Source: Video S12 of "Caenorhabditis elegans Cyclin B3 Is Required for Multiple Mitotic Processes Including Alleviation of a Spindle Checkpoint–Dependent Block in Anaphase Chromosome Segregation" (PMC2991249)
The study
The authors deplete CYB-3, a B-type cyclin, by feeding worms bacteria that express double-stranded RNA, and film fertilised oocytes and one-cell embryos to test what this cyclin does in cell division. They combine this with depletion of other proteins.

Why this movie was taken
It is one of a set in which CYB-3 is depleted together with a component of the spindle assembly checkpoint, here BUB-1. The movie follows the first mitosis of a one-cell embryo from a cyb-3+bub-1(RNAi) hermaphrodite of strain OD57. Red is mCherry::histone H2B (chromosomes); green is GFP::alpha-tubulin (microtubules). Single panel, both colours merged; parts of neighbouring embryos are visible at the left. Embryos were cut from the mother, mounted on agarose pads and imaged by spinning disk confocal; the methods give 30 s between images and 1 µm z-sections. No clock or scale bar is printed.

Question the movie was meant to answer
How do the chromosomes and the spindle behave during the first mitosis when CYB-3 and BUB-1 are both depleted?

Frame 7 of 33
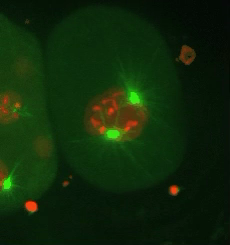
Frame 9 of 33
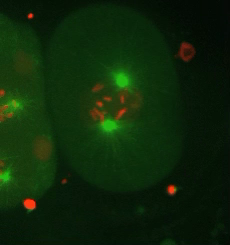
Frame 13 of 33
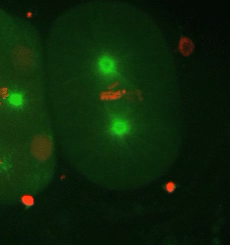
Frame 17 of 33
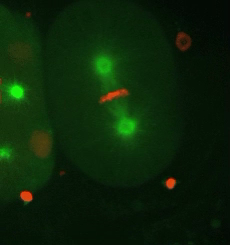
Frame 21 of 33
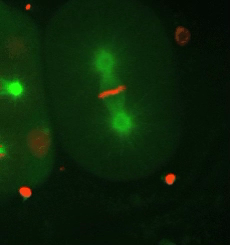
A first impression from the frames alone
Neighbouring blastomeres stay in mitosis longer than the filmed zygote, with no visible exit. A neighbour nucleus loses its H2B haze at about frames 7-8, slightly before the zygote. Its pole then becomes compact and bright and is still so at frame 33, with fibres running toward the chromatin. A second focus also stays bright, with rod-like H2B beside it late in the movie. Neither visible pole swells into a hollow ring, flattens or fragments. Over the same period the zygote goes from envelope breakdown through anaphase to pole disassembly. If the neighbour had the same double depletion, the escape from the CYB-3 block may be incomplete, variable between embryos or weaker after the first division. The notes used these poles only as a bleaching control. The neighbour could have different knockdown, or more than one spindle could pass through this plane.

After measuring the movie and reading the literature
One neighbouring embryo cell stays longer in mitosis
In a film of a worm embryo treated to remove cyclin B3 and the checkpoint protein BUB-1, one cell of an older embryo at the edge of the picture enters division slightly earlier than the filmed one-cell embryo and still has an intact spindle pole when the film ends, after the one-cell embryo has divided, but its chromosomes are out of view by then and the cause was not tested.

What cannot be tested comes first: there is no second cyb-3+bub-1 movie, no filmed control neighbour, no BUB-1 or CYB-3 level for this cell, no known lineage, and its chromosomes leave the field. The finding rests on one cell of one embryo.

The filmed zygote divides. Beside it lies part of an older, multicellular embryo in which the first reader saw two arrested poles. One of the two holds up. In the upper cell, nuclear H2B haze disperses at frames 7-8, about two frames before the zygote's. Its pole is compact, bright and without a detectable hollow from frame 12 to 33, while the zygote's poles swell, reach anaphase at frame 25 and nearly vanish by frame 33. This pole therefore persists at least 25 frames after breakdown, about 12.5 min if the 30 s interval of the Methods and the clocked movies applies. Tracking shows no replacement, and the same kind of measurement detects a real exit in the cyb-3+san-1 neighbour.

Several measurements weigh against a strong reading. The pole is saturated in nine frames, dims slightly and is largest at frames 30 and 33, so the start of an exit at the very end is possible. Its chromatin is nearly gone from view from frame 17, so lack of anaphase is inferred from the pole. The lower focus flickers at the cut edge and is dropped. Neighbours are not generally blocked: an S8 pole and the S11 first-division neighbour exit.

The cause is untested. The duration is close to that of CYB-3 loss with an intact checkpoint: 21-22 frames to pole breakdown in the S8 zygote, about 22 in Fig. 3D, about 20-21 in Fig. S3B, and at least 20 in one S8 neighbour mitosis. The simplest reading is residual BUB-1 in an embryo fertilised earlier during feeding. BUB-1 loss itself delays zygotic anaphase, about 200 s against 140 s, and checkpoint strength differs between P1 and AB; either could contribute.

The source paper uses this movie only to report anaphase in the zygote and finds incomplete rescue with mdf-1 (7 of 14 still in metaphase). It notes on-schedule centrosome breakdown in cyb-3 zygotes; this pole exceeds that schedule by only about three to five frames, which is a lead. Scoring every blastomere in uncropped stacks of cyb-3, bub-1 and double RNAi would decide.

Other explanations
(1) BUB-1 loss itself delays anaphase and adds to CYB-3 loss. For: BUB-1-depleted zygotes enter anaphase at about 200 s against 140 s (PMC6303103). Against: only about 60 s, and the double-depleted zygote here divides. About 0.2.
(2) Stronger checkpoint in later or germline cells. For: P1 holds longer than AB on monopolar spindles (PMC13104992). Against: needs a working checkpoint despite BUB-1 depletion; lineage unknown. About 0.13.
(3) Damage, light exposure or missegregation from an earlier defective division. For: the S8 neighbour has lobed nuclei after its earlier exit. Against: the zygote in the same field proceeds. Not tested. About 0.15.
(4) Cropping or succession of spindles. For: applies to the lower focus; upper-pole steps are largest at frames 12-15. Against for the upper pole: continuous position, area and brightness; exit is detected where it is visible, in the S11 neighbour, where signal falls from 28.7 (frame 12) to 5.3 (frame 20). About 0.07.

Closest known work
Nearest, opened: PMC2991249 (source): same depletion and prolonged CYB-3-loss mitosis, but only first mitosis is timed and cyb-3+bub-1 is not plotted. Left as new: one later blastomere of a presumed cyb-3+bub-1 embryo with an intact pole for at least 25 frames. PMC6303103 (opened, passages): BUB-1 depletion alone delays zygotic anaphase; no CYB-3 depletion. PMC13104992 (preprint, opened, passages): P1 checkpoint stronger than AB; no CYB-3 or BUB-1 depletion. PMC3411242 (opened, passages): CYB-3 dosage, one-cell timing. PMC2691579 (opened, passages): bub-1 mutants, maternal and zygotic roles. PMC7255879 (not opened; search abstract): unequal CYB-3 between AB/P1 and EMS/P2. Seven searches found no timing of later divisions in cyb-3+bub-1 embryos.

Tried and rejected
Spindle replacement at the upper pole: not supported by tracking. Bleaching as the cause of the zygote's fading poles: rejected, the neighbour pole stays bright in the same frames. Repeated frames: none, differences 2.2-4.7. Lower focus as a second case: rejected. S11 daughters as a repeat: rejected, too short. My earlier statement that both kinds of neighbour support a block is narrowed: one S8 pole and the S11 first division did exit. S12 has no clock; S5 and S6 clocks give 30 s, so minutes are inferred.

